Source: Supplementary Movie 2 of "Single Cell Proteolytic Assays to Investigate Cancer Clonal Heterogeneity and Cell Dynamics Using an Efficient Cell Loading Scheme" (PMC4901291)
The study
The authors build microfluidic chips to measure protease activity in single cultured breast cancer cells. A second, separate chip is used to grow spheres, each intended to come from one cell, so that cells within and between clones can be compared.

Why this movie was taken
It documents cell loading in the sphere-forming chip. MDA-MB-231 cells (human breast cancer line) in suspension are brought into a chamber by gravity flow; a liquid height difference between inlet and outlet drives it, with no external pump (stated flow 0.04 µl/min). The design includes a capture site and a serpentine path, and the chip's bottom is coated with the non-adherent polymer polyHEMA. The view is a single greyscale transmitted-light panel of one chamber, with no fluorescent marker. Nothing is labelled in the frames, and no clock, frame interval or scale bar is given.

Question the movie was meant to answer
What happens to a cell that enters a chamber under gravity flow, what route does it take and where does it go?

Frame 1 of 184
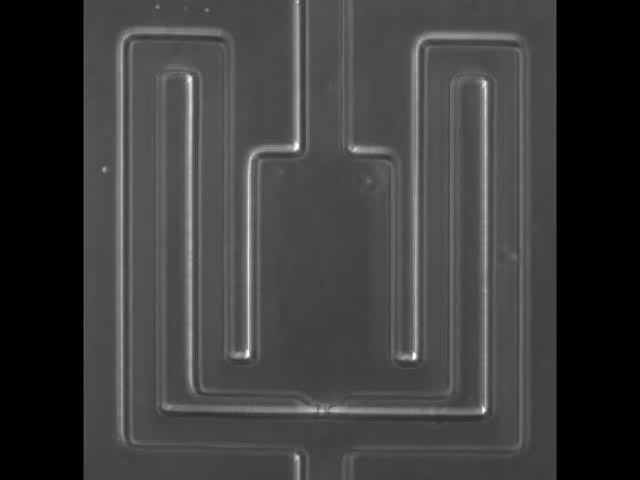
This chamber is built to catch one suspended MDA-MB-231 cell and keep it from attaching, so that any sphere growing there could be traced to a single founder. These breast cancer cells normally spread and crawl on a surface. Once detached, such cells generally round up under cortical actomyosin tension, and they cannot swim, so over a short loading period the medium should carry them passively. The polyHEMA-coated floor denies their integrins a foothold, which selects for cells that can survive and divide without anchorage.

Medium probably enters the broad central chamber through the upper neck and has two ways out: straight through the tiny gap in the lower wall, presumably the capture site, or around the two long serpentine arms that fold up and back to the lower channel. In similar hydrodynamic traps, flow through the gap draws a cell in; the cell is too large to pass easily, plugs it, and pushes later flow into the bypass. The movie tests whether a gravity-driven cell follows that route, and whether it stays whole and held or squeezes through.

For now the chamber is unoccupied: no clear rounded cell lies in the neck, central space or arms, and the gap looks open. A faint spot near the chamber's upper shoulder is too indistinct to call a cell. Flow itself cannot be seen until something is carried by it.

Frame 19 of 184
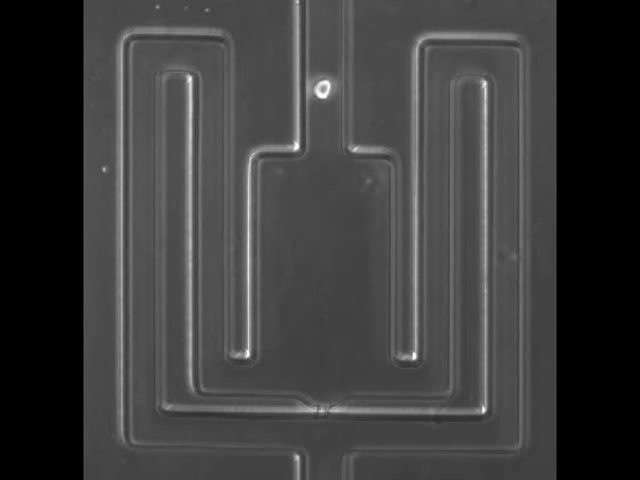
One tumour cell has entered from the upper neck, and the medium is carrying it passively toward the chamber, which confirms the inlet side I had inferred. The cell advances by nearly equal steps along the neck's midline, without pausing or visibly touching the side walls. That steadiness fits a stable liquid height difference driving laminar flow. A crawling cell would extend protrusions and grip a surface, and a cell forming adhesions would be expected to stick and release; neither is seen here. This view cannot show whether it is gliding close to the floor.

The cell stays compact and slightly oval, with a bright refractile rim that suggests an intact membrane, though this alone does not prove viability. Cortical actomyosin probably maintains this shape. The cell is about half as wide as the neck, so it passes without squeezing. No second cell follows yet, and the faint spot by the chamber's shoulder has stayed put, so it is not a cell moving with the flow.

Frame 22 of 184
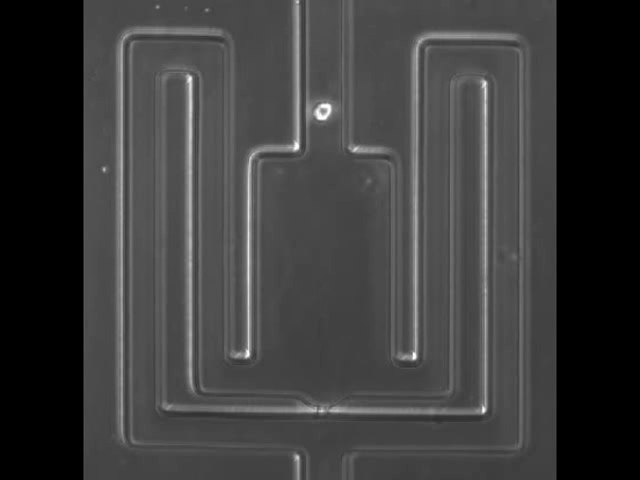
The medium is still carrying the tumour cell down the neck. It has advanced a little more than one cell diameter, keeping close to the midline, and is now about two diameters short of the chamber mouth. It shows no pause or sideways drift, so nothing suggests that it is sticking to the walls.

The cell's long axis now leans further from the flow direction, and its rim looks slightly more angular. The cell is probably turning as a whole: in channel flow, fluid moves slower toward the walls, and that shear slowly rotates an oval body even close to the centre. A small change in focus or real surface deformation could also alter the outline. With no lasting stretch or protrusion, there is little sign that the flow is straining its cortex or that the cell is actively crawling.

It has not reached the widening, so its route beyond is still untested.

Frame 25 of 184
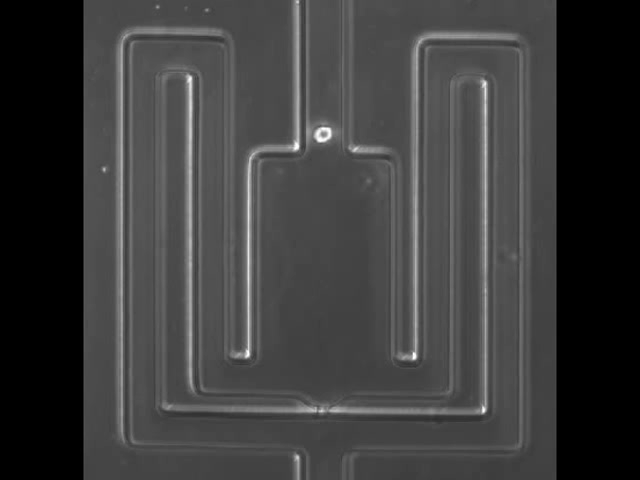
The medium has carried the tumour cell almost to the chamber mouth, less than one cell diameter short of the widening. It again advanced a little more than one diameter, about the same step as before, so neither adhesion nor the approaching expansion has measurably slowed it, and it stays near the midline.

The cell's long axis has swung further and now lies closer to crosswise. This continued turn, with no clear lasting change in size or outline, strengthens the idea that the cell is rotating as a whole rather than deforming. Shear from a slight off-centre position could drive it. Close to the mouth, streamlines that begin to spread sideways may also help turn the oval across the flow, though the turn began further upstream. The rim remains bright and smooth, without blebs or protrusions, so the cortex is probably under little strain.

If flow through the neck stays constant, the cell should slow once it enters the wider chamber.

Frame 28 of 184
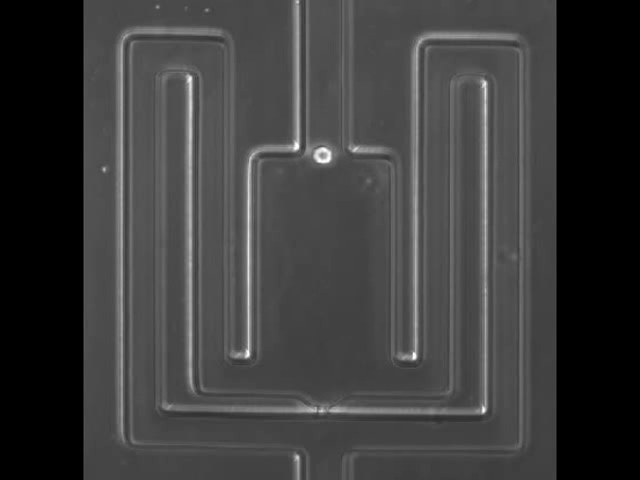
The tumour cell has reached the chamber mouth, still carried passively and level with the corners where the walls fall away. It covered about 1.1 diameters, roughly a tenth less than its steady step in the neck, so the expected slowing is just beginning. A small drop is reasonable here, because the fluid around it has only started to spread. The cell stays near the midline and clear of both corners, with no sign of being caught on an edge.

Its outline is now almost round, with the slight remaining long axis lying crosswise, a thicker bright rim and a smaller dark centre. An in-plane turn alone would not make an oval look round, so I was too confident about simple rotation. The cell is probably also tipping its long axis toward the viewer; its cortex may be rounding up slightly, or a small change in height relative to focus could thicken the rim. It remains compact, without blebs or protrusions.

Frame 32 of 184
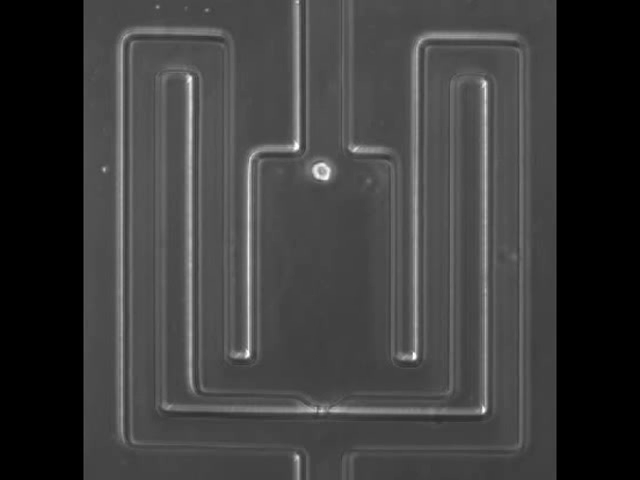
The tumour cell has entered the chamber and is slowing, as expected for a passive body whose carrying fluid spreads into a wider space. The image updates once in this interval, and the cell advances about 0.8 of a diameter in that step, compared with 1.1 in the previous one and 1.2 in the neck, so it has lost about a third of its neck speed. The same volume of medium now crosses a broader section, which explains this without adhesion. The cell is just past the mouth, still near the midline and clear of both corners; contact with the polyHEMA floor could also slow it, but this view cannot show that.

Its outline is slightly angular again, with an uneven rim, and its long axis has passed through crosswise to the opposite diagonal, continuing the turn begun in the neck. This weakens the idea that the cortex had rounded up for good and fits an irregular cell turning to show different faces, although focus could contribute. It remains compact, with no clear bleb or protrusion. If spreading flow is the cause, it should slow further as it moves deeper.

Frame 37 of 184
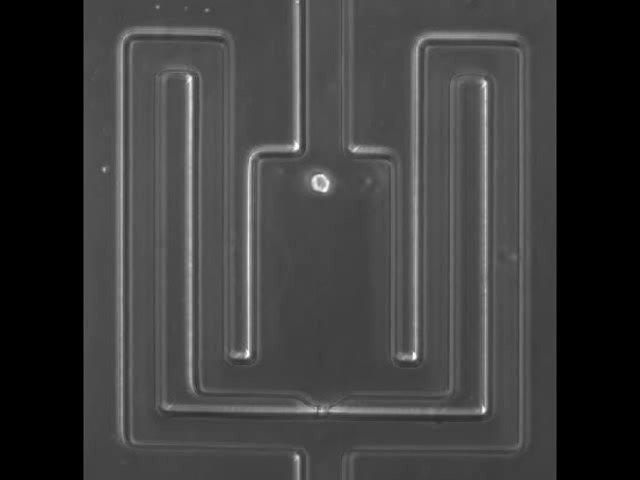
The medium has carried the tumour cell further into the chamber, and the cell keeps slowing as the flow spreads. It advanced about 0.6 of a diameter in one step, half of its neck step, and otherwise held still with its outline unchanged. The rest of the view is also unchanged during such holds, as it is between steps in the neck, so they are repeated images rather than adhesion; the shrinking steps are the true sign of slowing.

The cell stays near the midline, where flow toward the lower gap and a symmetric split into both arms would both carry it at first, so its route is undecided. It is edging slightly to one side, as a cell just off-centre should when streamlines fan out. The chamber is about three to four times wider than the neck, so at equal depth a fully spread flow should slow it further. Its slightly angular outline shows no blebs or protrusions, consistent with an intact, unattached cell.

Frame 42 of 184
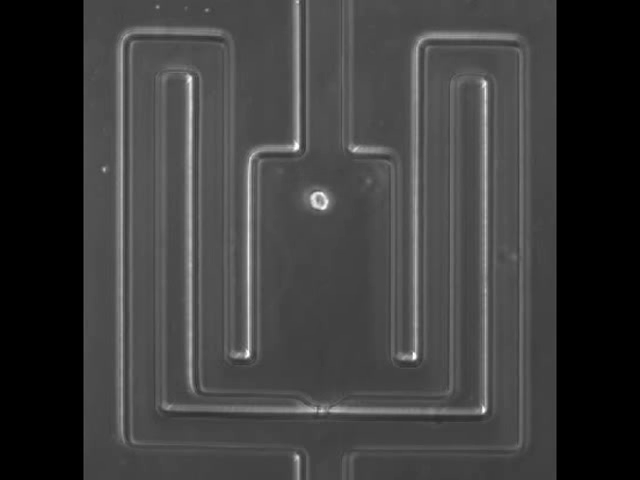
The medium is still carrying the tumour cell deeper into the chamber, and the cell is still slowing. It advances nearly one diameter in two steps, the second about 15% shorter than the first, which leaves it at roughly a third of its neck speed. Slowing that fades gradually over about a chamber half-width is what spreading flow predicts; a cell catching on the polyHEMA floor would be expected to slow irregularly, although smooth drag from gliding near the floor cannot be excluded.

The cell has also edged a little further to one side, about a sixth of a diameter from its line in the neck, probably following a streamline that fans outward. It keeps nearly the same slightly angular outline and diagonal tilt as it moves, so it is turning little in this interval. It shows no blebs or protrusions.

The cell remains almost in line with the lower gap and far upstream of the arm entrances, so its route is still undecided.

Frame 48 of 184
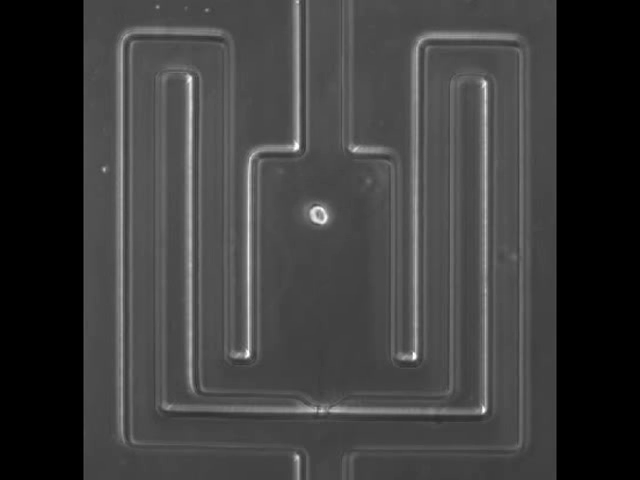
The medium is carrying the tumour cell down the chamber close to its midline, and the slowing is now slight. The cell advances about 0.8 of a diameter in two steps, each a little shorter than the one before, so the flow has nearly finished spreading. Its speed is now just under a third of that in the neck, close to what the three- to four-fold widening predicts if depth is unchanged. Simple dilution of the flow therefore explains the slowing without floor drag, although a light, steady contact cannot be excluded. This stretch gives no sign of sticking and release on the polyHEMA floor.

The cell looks slightly more oval, with a narrower dark centre; a small tilt or change in focus is more likely than stretching, because shear near the midline should be weak. It stays compact, without protrusions, and its sideways drift has almost died away. It remains many diameters above the gap, so capture or bypass is still undecided.

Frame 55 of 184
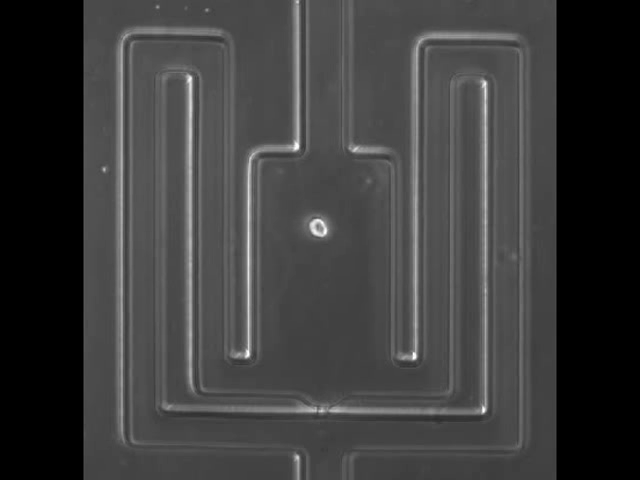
The medium is still carrying the tumour cell slowly down the chamber. It advances about 0.7 of a diameter in two similar steps, with almost no sideways drift, at just over a quarter of its neck speed. That remains within what a three- to four-fold widening predicts, so the slight drop since the last interval need not mean more drag; the cell is probably reaching the pace of fully spread flow.

The cell stays in place for the first few frames before each image shows it further on. Its outline is unchanged during the hold, so repeated images are likelier than sticking, although a very brief pause could still hide between updates.

The cell keeps the same tilt and compact shape, which fits weak shear near the midline and probably a cortex under little load. It is still about seven diameters above the arm entrances, so its route is undecided.

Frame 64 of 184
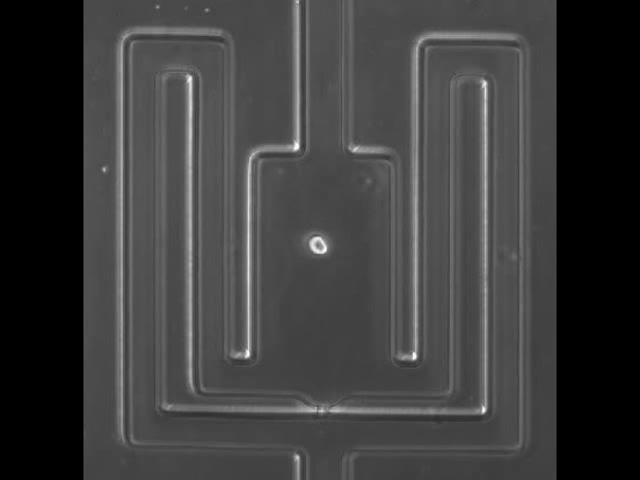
The tumour cell is now moving at a steady pace with fully spread flow, covering about 0.9 of a diameter in three nearly equal steps, still at about a quarter to a third of its neck speed per frame. The chamber's width is constant here, so an unattached cell should neither speed up nor slow down. The short hold between steps comes with an unchanged outline and no smaller step afterwards, which again fits repeated images better than sticking.

The cell's rim and halo stay similarly sharp, so it is probably not changing height much. It may already be gliding low over the polyHEMA, since cells are denser than medium, but this view cannot show that. It rides slightly to one side of the midline without drifting across, as laminar flow predicts. That small offset could bias which arm it enters if the gap does not draw it in. It is still nearly six diameters above the arm entrances.

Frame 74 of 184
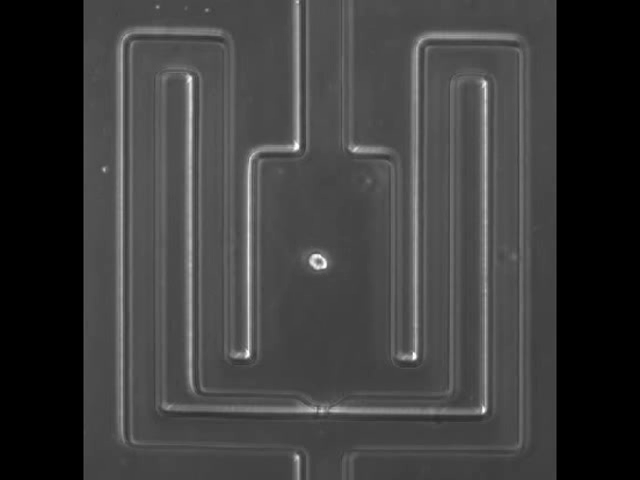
The medium keeps carrying the tumour cell down the chamber at about a quarter of its neck speed. It covers about 0.9 of a diameter in three nearly equal steps, so there is no sign of growing drag or adhesion to the polyHEMA floor. It holds its small offset from the midline and is still about five diameters above the arm entrances, with its route undecided.

The cell is turning again. Its diagonal long axis swings toward crosswise, and its outline shortens by about a tenth along the flow while its width across the flow hardly changes; the rim grows more uneven and the dark centre smaller. I earlier linked its steady orientation to weak shear near the midline, but that covers only side-to-side shear; an unattached cell off mid-height would also meet shear between floor and ceiling. That shear could slowly tip the oval and foreshorten it along the flow, as seen here. Active reshaping by cortical actomyosin or a focus change remains possible. No protrusion or clear bleb appears.

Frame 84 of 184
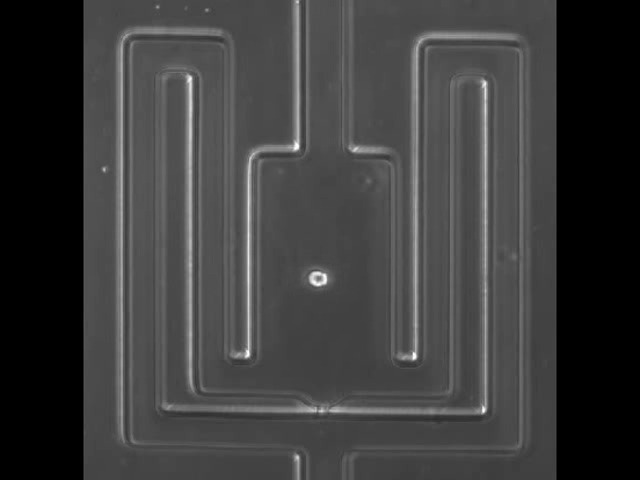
The medium is still carrying the tumour cell at the same slow pace, about 0.9 of a diameter in three nearly equal steps, so flow through the chamber is steady and nothing suggests growing contact with the polyHEMA floor. The cell keeps its small offset from the midline and remains four to five diameters above the arm entrances, too far upstream to reveal its route.

Meanwhile the cell continues to turn, its outline going from a diagonal oval to one lying nearly crosswise to the flow. Side-to-side shear is a poor explanation: medium moves faster nearer the midline and should turn the cell the opposite way at this offset. End-over-end tipping in floor-to-ceiling shear fits better, because it would foreshorten the length along the flow and leave the width showing. A slow shape change in the cortex could look similar. The small lobe on the side nearer the midline persists throughout, so it is probably a fixed irregularity rather than a growing bleb or protrusion.

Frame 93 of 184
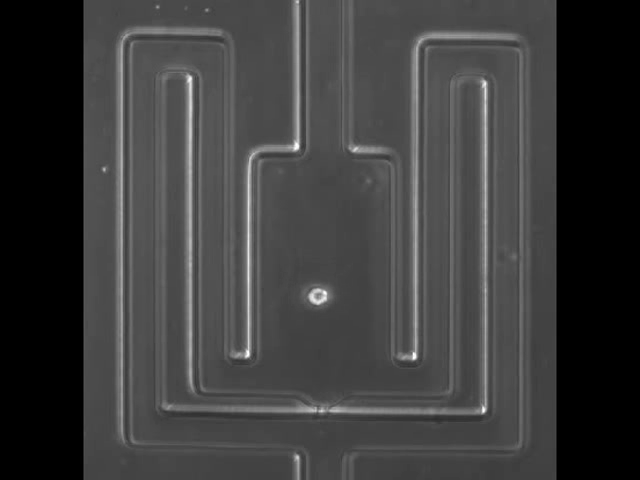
The medium is still carrying the tumour cell toward the lower wall without slowing or sideways drift. It covers just under one diameter in three nearly equal steps, leaving it about three and a half diameters above the arm entrances and about six above the gap. Its path therefore remains passive, with no sign of growing adhesion to the polyHEMA floor.

Its speed will soon be informative. If most medium leaves through the arms, flow near the midline should slow and split sideways ahead of the lower wall; if the gap takes a large share, the cell should keep heading for it. Neither effect is visible yet.

The cell's crosswise oval has become rounder and slightly angular, regaining some length along the flow, while its small lobe persists. Continued end-over-end tipping would do this, although a focus change or subtle cortical reshaping could contribute. It shows no growing bleb or protrusion.

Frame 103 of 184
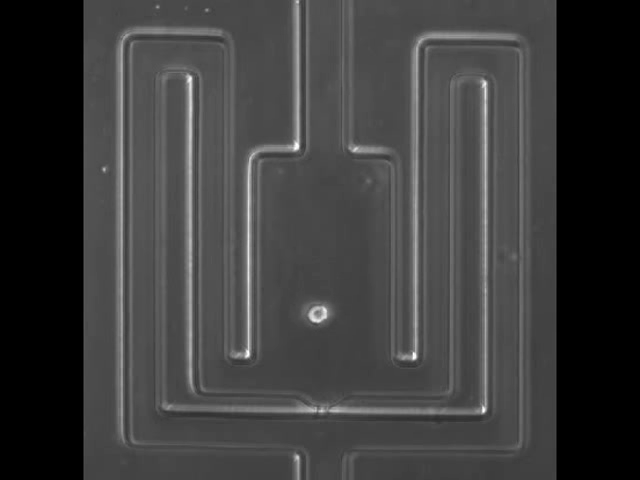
The medium is still carrying the tumour cell straight toward the lower wall at its steady chamber pace, about 0.9 of a diameter in three nearly equal steps. It is now about two and a half diameters above the arm entrances and just under five above the gap. The split in flow has not yet visibly affected it, but that does not favour the gap: in a shallow laminar chamber, an exit should mainly redirect fluid within a fraction of the chamber's width upstream, so the real test probably comes in the last diameter or two. The cell is almost in line with the gap, so its small midline offset need not send it into an arm.

The cell's long axis has passed through crosswise and now tilts toward the opposite diagonal, with the lobe carried round to the upstream corner nearer the midline. Its outline also keeps regaining length along the flow. One continuous turn of an irregular body does this; in shear, an elongated body can "kayak", its axis circling the crosswise direction (PMC8000912), which from above looks like a swing from one diagonal to the other. Cortical reshaping would not so easily move the lobe together with the axis. No protrusion or growing bleb appears.

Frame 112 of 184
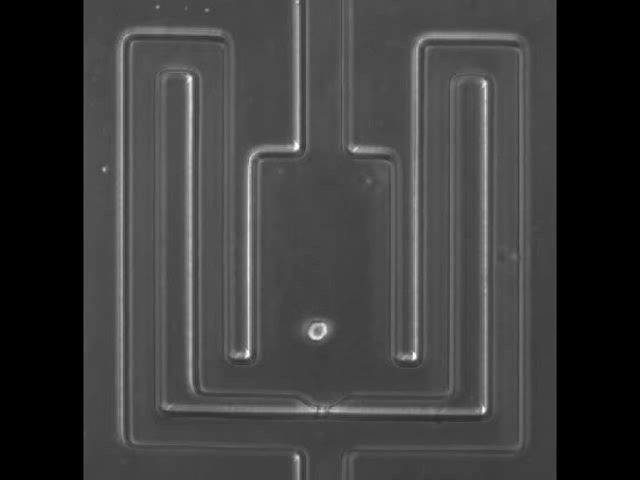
The medium is still carrying the tumour cell straight toward the lower wall, about 0.9 of a diameter in three nearly equal steps with no sideways drift. The cell is now a little under two diameters above the arm entrances and about four above the gap, within a quarter of the chamber's width of the place where the flow divides. If the arms take most of the medium, the midline stream should begin to weaken about here. Any slowing so far is only a few per cent, which at most hints that the gap draws a useful share; the effect could still be smaller than these coarse steps reveal.

The cell's long axis continues its slow turn on the new diagonal, though it still lies nearer crosswise than along the flow, and the dark centre is larger. The outline is now close to its broadest again, after being smallest around its crosswise pose. Size and tilt changing together fit the kayaking turn better than focus or cortical reshaping, though neither is excluded. With no protrusion or bleb, the cell shows no sign of gripping the polyHEMA floor.

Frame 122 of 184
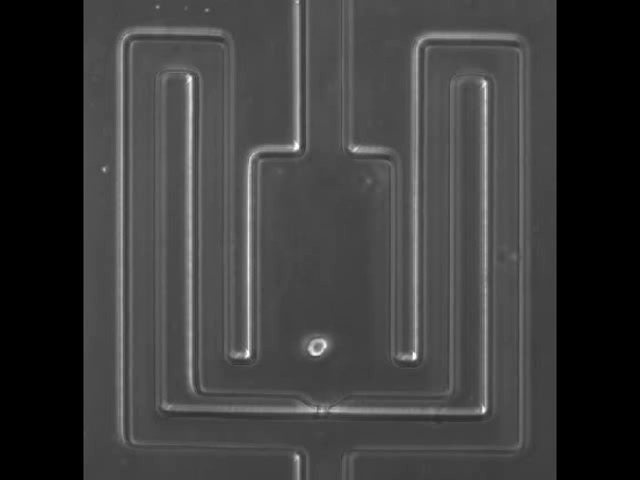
The medium is still carrying the tumour cell straight toward the lower wall, bringing it less than one diameter above the arm entrances and about three and a half above the gap. It covers about 0.8 of a diameter in three steps, a little less than before, so it has now lost roughly a tenth of its chamber speed. Medium has probably begun to leave sideways for the arms, weakening the midline stream. The loss is small: if the arms took almost everything, the cell should be slowing much more by this point. With no sideways drift either, the idea that the gap draws a useful share gains some support, though capture is not settled. A cell sinking into slower fluid near the floor could also lose a little speed.

The cell's long axis stays on the same diagonal, so its turn has almost stopped for now. A body kayaking in shear would pause like this at the extreme of its swing. The rim stays bright and compact, with no protrusion or growing bleb to suggest gripping or active movement.

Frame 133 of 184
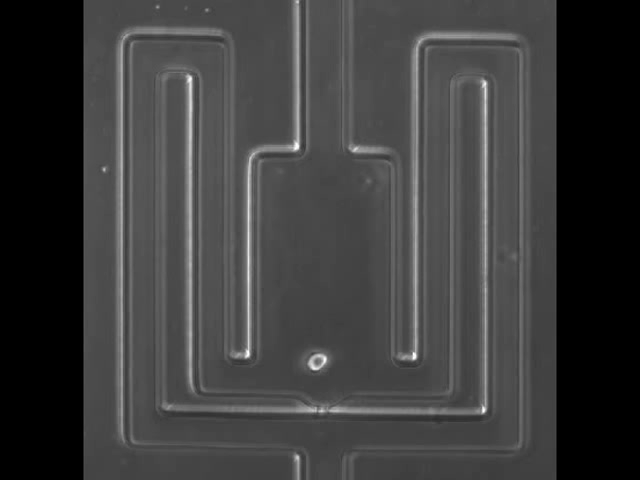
The tumour cell has drawn level with the arm entrances, where medium can turn sideways, yet it is still carried straight toward the gap, now about two and a half diameters ahead. It covers about 0.8 of a diameter in three nearly equal steps and is now about 15% below its steady chamber pace. Because the loss has built up over several steps, uneven image timing is a poor explanation; some midline medium is probably feeding the arms. Most of the cell's speed remains, so the gap must still be drawing fluid along its line. The lack of sideways drift doesn't rule out bypass, because a nearly symmetric split pulls little on a cell so close to the midline.

The cell keeps its diagonal oval and looks slightly narrower, without swinging crosswise. That gives no support to spreading flow turning it and leaves slow tipping more likely. No protrusion or growing bleb appears, and its continued movement argues against firm adhesion to the polyHEMA floor.

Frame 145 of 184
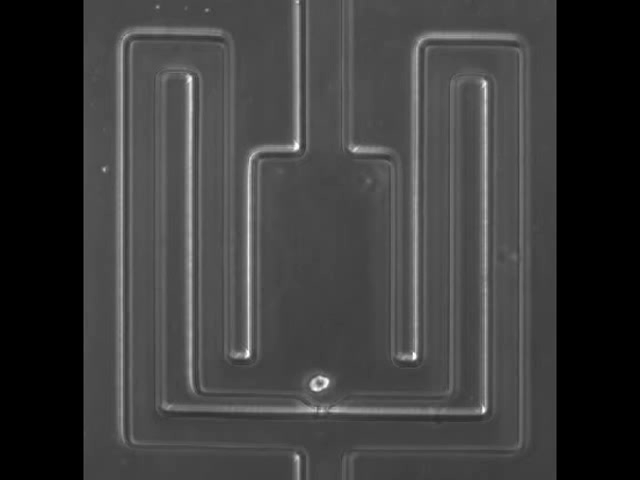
The medium is drawing the tumour cell toward the gap rather than into either arm. The cell has passed the arm entrances by about one diameter and is now roughly 1.4 diameters above the gap, just short of the funnel in the lower wall. It covers about 1.1 diameters in four steps: the first two keep the slightly reduced pace it had beside the arms, and the last two lengthen, the final one by about 30%. Its mild slowing has therefore turned into acceleration. In the last step the cell also shifts slightly toward the gap's axis. Speeding up while moving inward is what streamlines converging on an open gap should produce, so the gap is carrying appreciable flow.

The cell's long axis has swung nearer crosswise and its rim is more angular. Converging flow should instead line an oval up with its path, so continued slow tipping is likelier. Its cortex shows no drawn-out tip, and the cell has not touched the gap, so capture and squeezing remain untested.

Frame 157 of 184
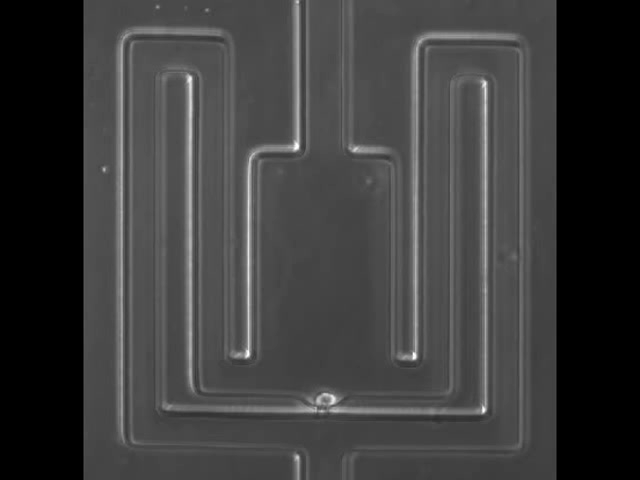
The medium has pulled the tumour cell into the funnel of the capture site, where it has stopped. The first of its two advances is about half a diameter, roughly twice its pace beside the arms, so the cell accelerated sharply as streamlines converged on the gap. The second is cut short as the cell reaches the narrowing, and it then barely moves for about six frames. That outlasts most earlier holds and happens exactly where the passage narrows, so mechanical blockage is likelier than repeated images or sticking to the polyHEMA. The acceleration, sideways shift and arrival confirm that the open gap drew enough flow to capture a cell already close to its axis.

The cell lies broadest across the funnel, resting slightly past the gap's axis, and looks flatter on its gap-facing side. Its cortex may be pressed gently against the walls, but the wall edge also blurs its outline there. The cell is nearly twice as wide as the gap. No part of it visibly enters, so cortical tension and internal stiffness are probably resisting the small pressure difference. As a plug, it should send more medium into the arms, although nothing yet traces that flow.

